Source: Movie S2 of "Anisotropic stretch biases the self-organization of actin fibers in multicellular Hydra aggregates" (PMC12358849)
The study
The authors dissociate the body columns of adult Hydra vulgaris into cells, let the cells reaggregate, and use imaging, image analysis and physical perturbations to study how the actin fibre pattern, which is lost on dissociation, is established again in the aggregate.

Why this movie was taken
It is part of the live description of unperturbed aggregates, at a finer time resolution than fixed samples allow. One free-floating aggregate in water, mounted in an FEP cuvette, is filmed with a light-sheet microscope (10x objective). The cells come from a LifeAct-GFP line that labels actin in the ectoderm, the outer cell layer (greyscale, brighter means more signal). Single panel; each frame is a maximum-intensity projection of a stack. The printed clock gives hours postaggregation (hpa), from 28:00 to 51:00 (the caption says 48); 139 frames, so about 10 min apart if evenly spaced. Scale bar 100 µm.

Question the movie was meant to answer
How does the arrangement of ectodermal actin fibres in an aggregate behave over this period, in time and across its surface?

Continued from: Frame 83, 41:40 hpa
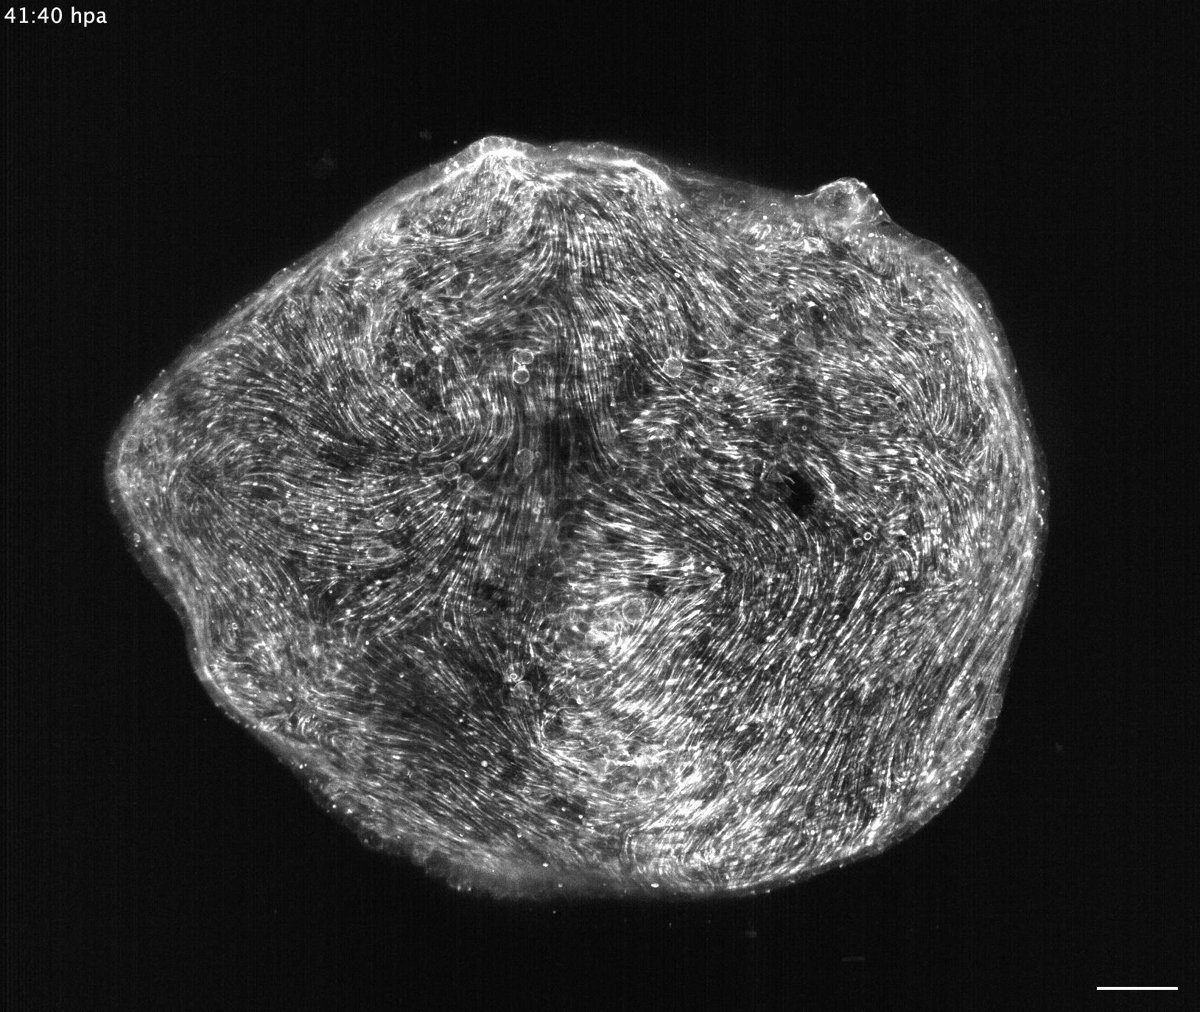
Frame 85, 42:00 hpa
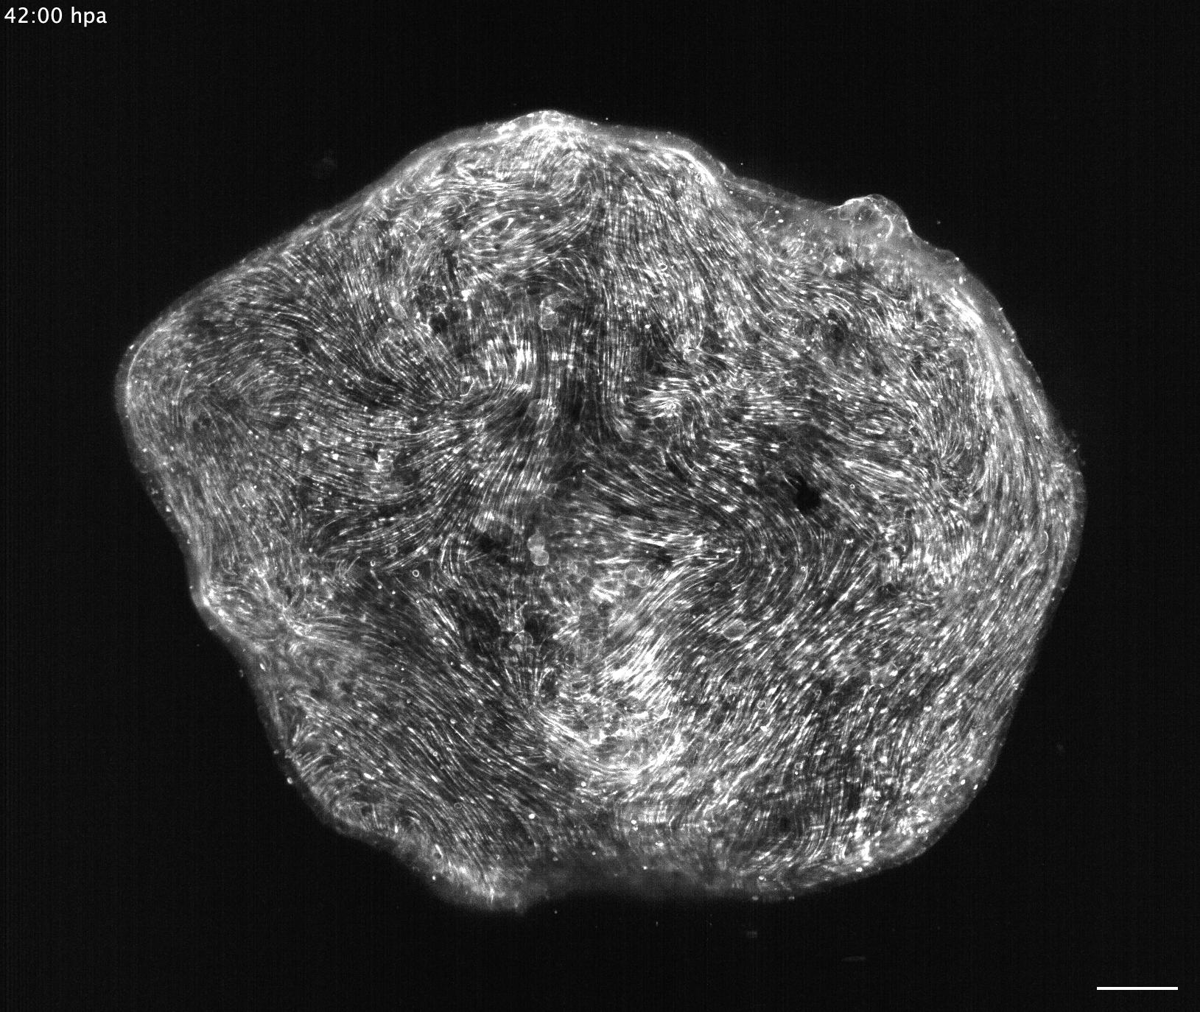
The ectodermal cells again deform together while their fibre pattern stays almost unchanged, so contraction moves between regions faster than the actin network reorganizes. At 41:50 the far lower flank dents briefly. By 42:00 it has filled out, while the flank below the protruding tip is pinched where LifeAct-marked fibres crowd together, and tissue below the pinch bulges. Local myoneme shortening there probably displaces lumen fluid toward slacker regions, although slight turning of this floating aggregate could account for part of the outline change.

The tip swings upward, and its focus lies slightly farther onto the visible face, with fibres arching around it. Bending or turning of the tip explains this better than new alignment in 20 minutes. The straight band, the sharp bend at the upper patch and the dark gap all persist. The lower patch brightens again without clearly gaining order, as expected if contraction compacts its actin. The bump stays attached.

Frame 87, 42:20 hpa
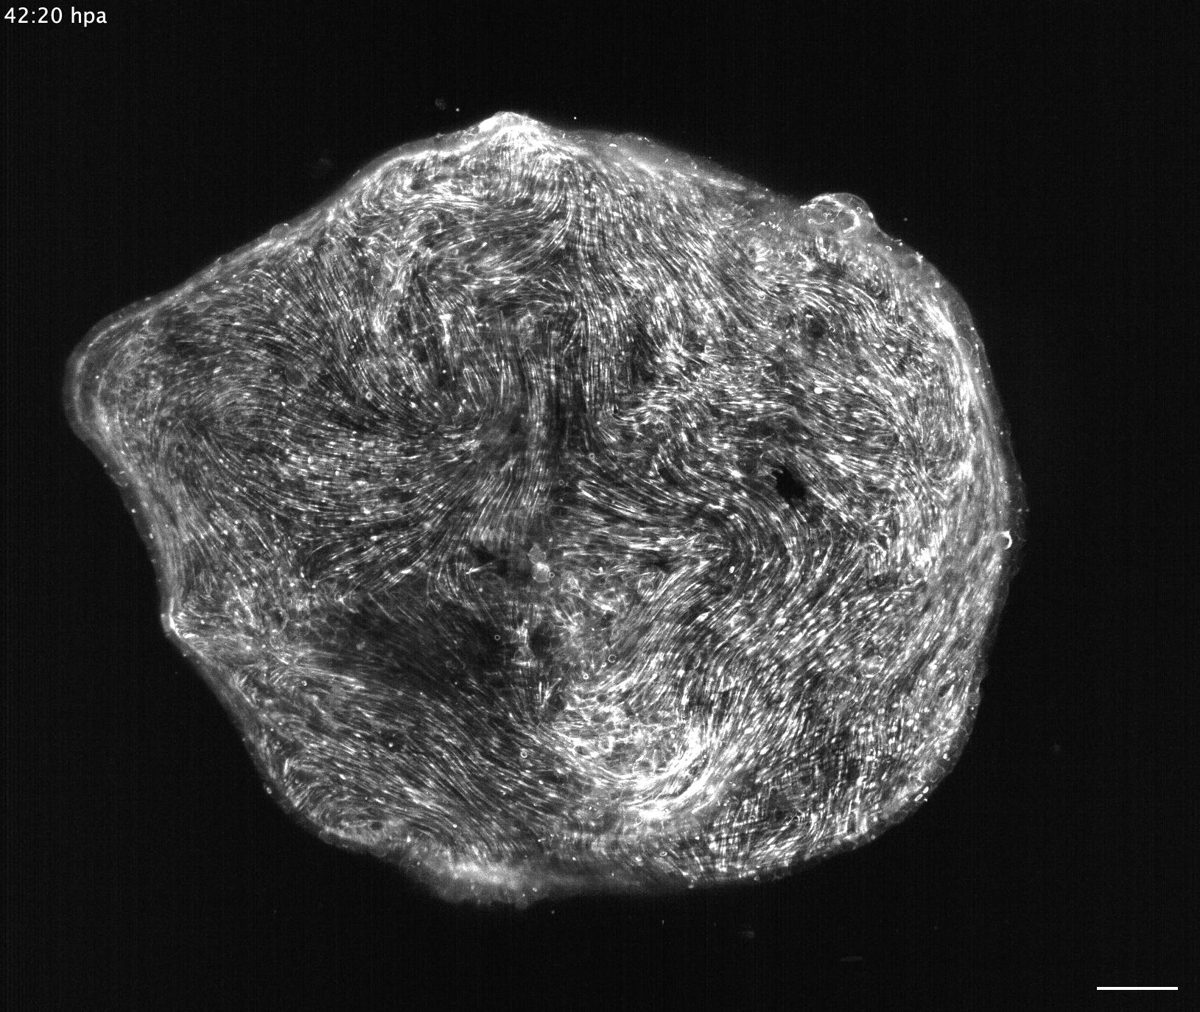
The ectodermal cells pass contraction from one region to another, and the shared fibre pattern again survives. At 42:10 the tissue beside the dark gap dims while the star-like focus compacts. By 42:20 that tissue is sharp again, but a new dim hollow lies between the pinched flank and the central patch. Myonemes probably pull these regions inward in turn.

The far flank draws in by roughly 70 µm and the tip pushes out by about 60 µm, mostly after 42:10, while structures near the centre barely move. Unequal movement fits lumen fluid being driven into the tip better than drift or simple rolling, though some turning is possible. Fibres still arch around the tip focus.

At the lower rim of the central patch, fibres crowd into a bright curved bundle, likely compaction more than new assembly, since cell outlines remain inside. The straight band, dark gap and bump persist.

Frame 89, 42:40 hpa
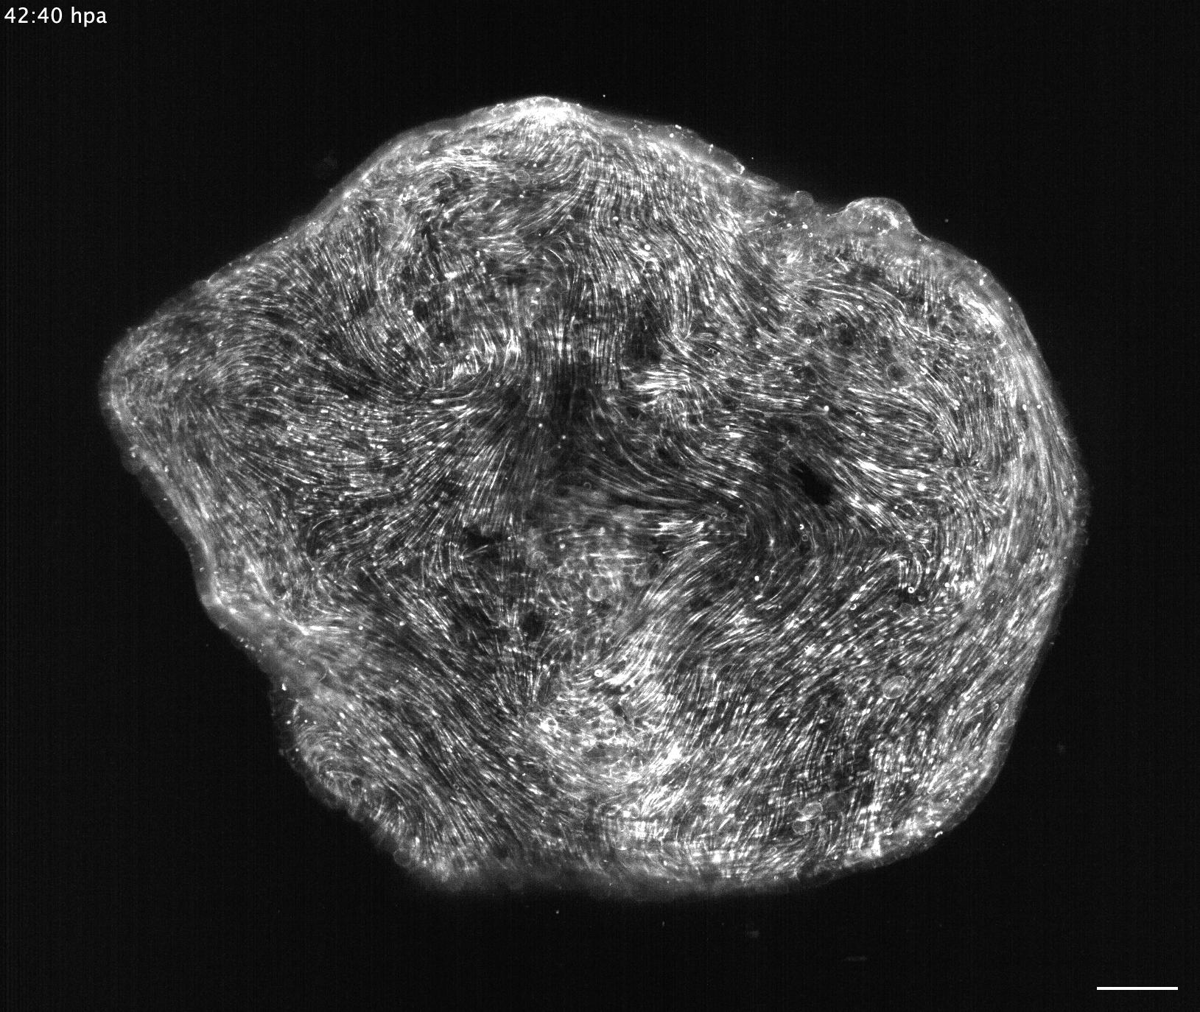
The ectodermal cells reverse the last strain and shift contraction elsewhere, again without visibly rewiring their fibres. By 42:30 the protruding tip has drawn back about 35 µm, the far flank has pushed out about 70 µm, and the hollow near the central patch has refilled with sharp fibres. The opposite movements at 42:20 fit lumen fluid sloshing between regions, although both ends now shift the same way, so some drift or turning of the aggregate may contribute.

The star-like focus compacts at 42:30 and loosens by 42:40, when the lower flank folds in sharply and the tissue around the straight band and dark gap dims. Above that dim part of the band, fibres curl and crowd, probably because myonemes there are shortening. The bright bundle at the central patch's rim spreads out, supporting compaction over new assembly, while the patch keeps its cell outlines. The tip focus, dark gap and bump persist, so these mismatches withstand repeated pulses.

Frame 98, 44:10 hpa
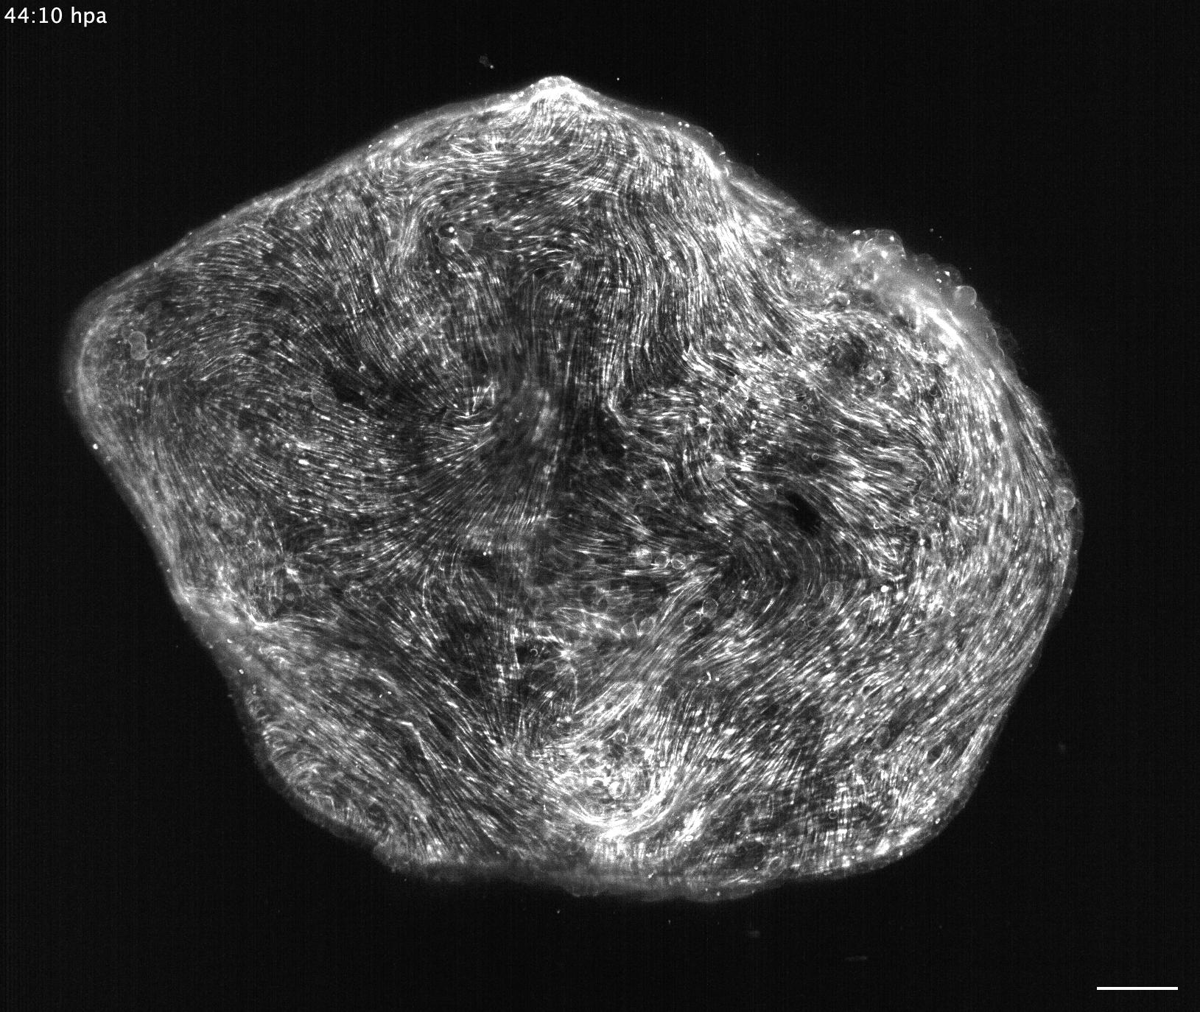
The ectodermal cells spend these 90 minutes in further rounds of contraction and recovery, and the large-scale fibre pattern largely survives. At 43:10 the tissue around the dark gap sinks and dims, and it is sharp again by 43:20. It dims once more at 43:40, and recovers mostly by 44:00. Repeated inward pulls by myonemes would explain this better than actin loss, because the same curved fibres return.

At 44:00 the upper dome pushes up between dents on both sides, then by 44:10 these smooth out and the protruding tip extends. Such alternation again fits lumen fluid moving between regions, with some turning possible. The far lower flank creases at 43:00 and 43:20, but its edge-parallel fibres reappear straight, so folding had only masked their order.

At the lower patch's rim, the bright curved bundle comes and goes, supporting reversible compaction; cell outlines inside still suggest delayed order. The tip focus and dark gap persist, while the star-like focus is less distinct after 43:40. The bump flattens into scattered rounded cells, making partial shedding possible but unproven.

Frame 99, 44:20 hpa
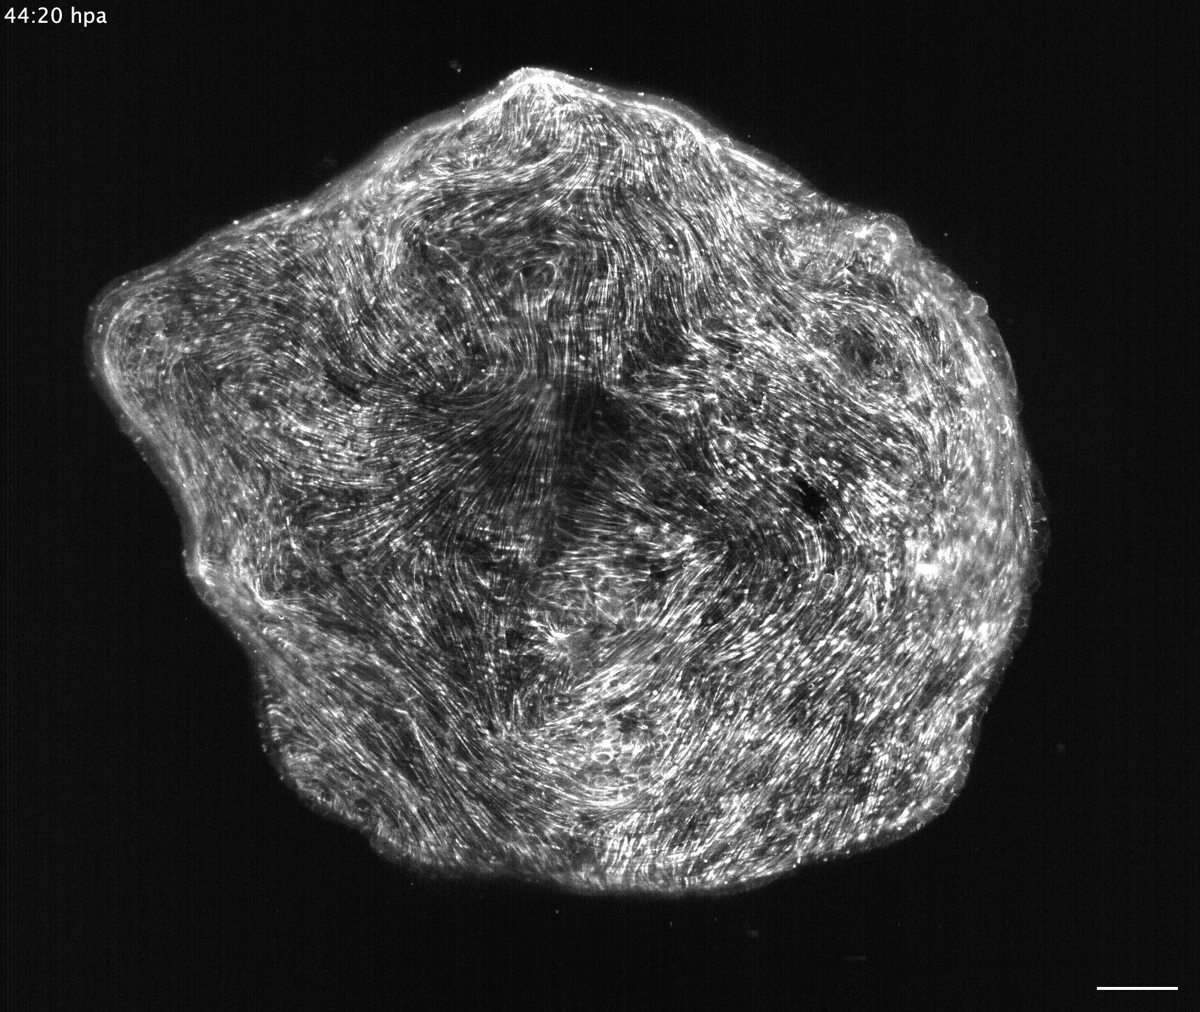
The ectodermal cells now shorten together across much of the aggregate, rather than passing contraction from one region to another. Within one interval the protruding tip draws back about 30 µm and the far flank about 40-50 µm, while the height barely changes. Because both ends move inward, simple drift cannot explain this. The lumen fluid probably bulges toward or away from the viewer, although turning or some fluid loss is possible.

On the far flank, LifeAct-marked fibres become shorter, thicker dashes, and pale cell outlines stand beyond them at the margin. This fits basal myonemes shortening while the cells grow taller, and scalloped edges suggest slack surface. The haze there could be folding or movement during the stack, so fibre loss need not be invoked.

The tissue at the centre sinks and dims again, yet the bends and streams keep their directions. The lower patch's curved bundle loosens, so its relaxation is out of step with the flank. The tip focus persists.

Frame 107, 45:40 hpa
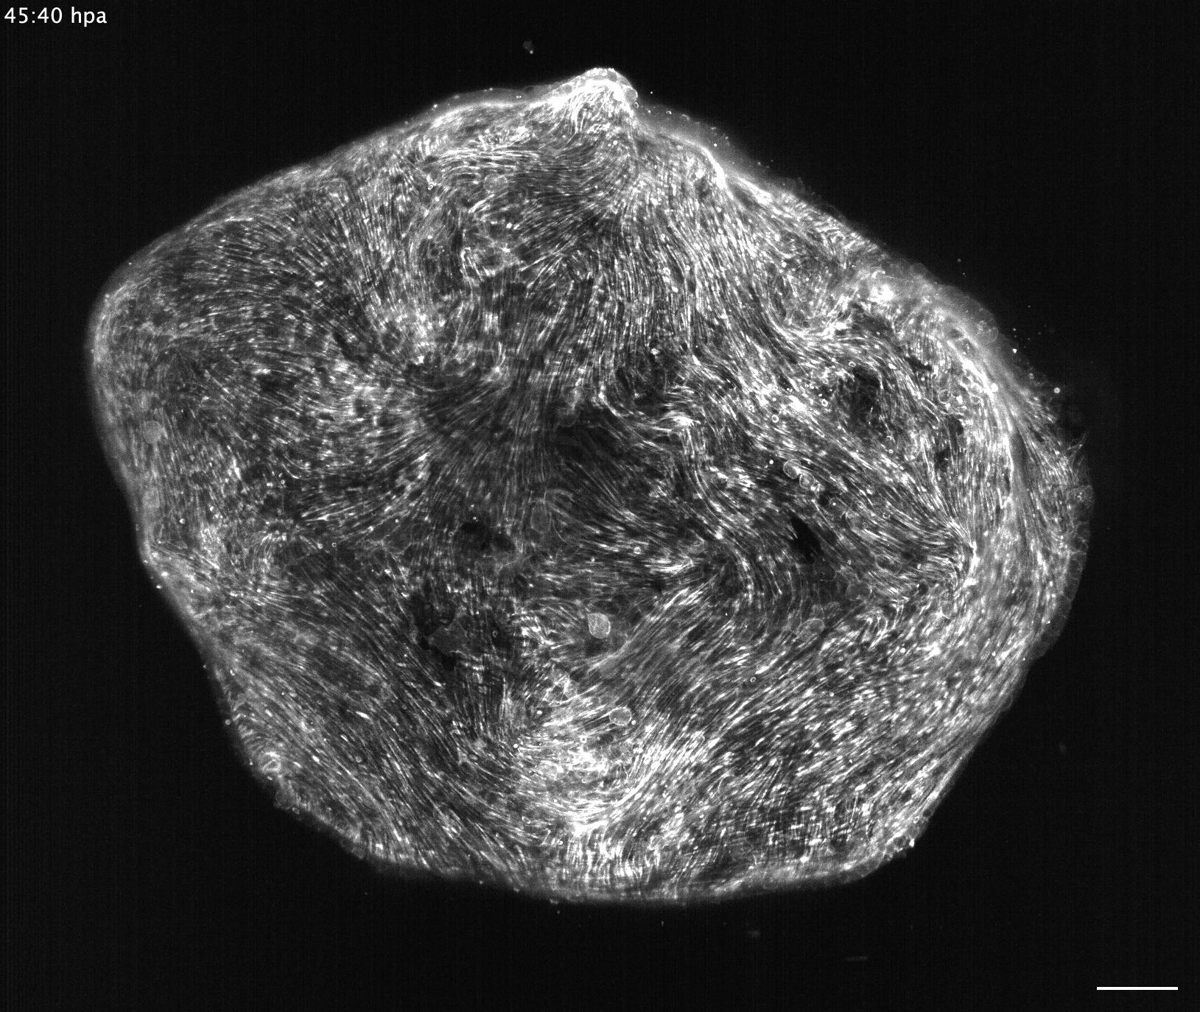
The ectodermal cells relax the broad shortening seen at 44:20 and contract again in smaller regions, keeping most of their fibre connections. By 45:00 the far flank has re-extended, and its thick dashes and haze have given way to longer LifeAct-marked fibres, which supports myoneme shortening over actin loss. At 45:30 the pinch below the protruding tip compacts and hazes; by 45:40 that flank has bulged out about 50 µm and the tip is blunter, as if lumen fluid fills tissue released from tension.

The upper dome swings toward the far flank at 44:50, returns by 45:00 and swings again by 45:40. Each swing straightens the curl beneath it, so strain or turning, not realignment, changes the fibres' apparent course. Its summit, where fibres had gathered toward the edge since about 37:30 and a bright point has stood since about 42:10, ends as a narrow peak with fibres radiating from it. This is probably a second focus that formed gradually, though its fate is unknown.

Small fibre-poor gaps between the pinch and lower patch, visible by 45:00, persist, perhaps because cells separate under strain. Scattered rounded cells could be loosening, but extrusion is not shown.

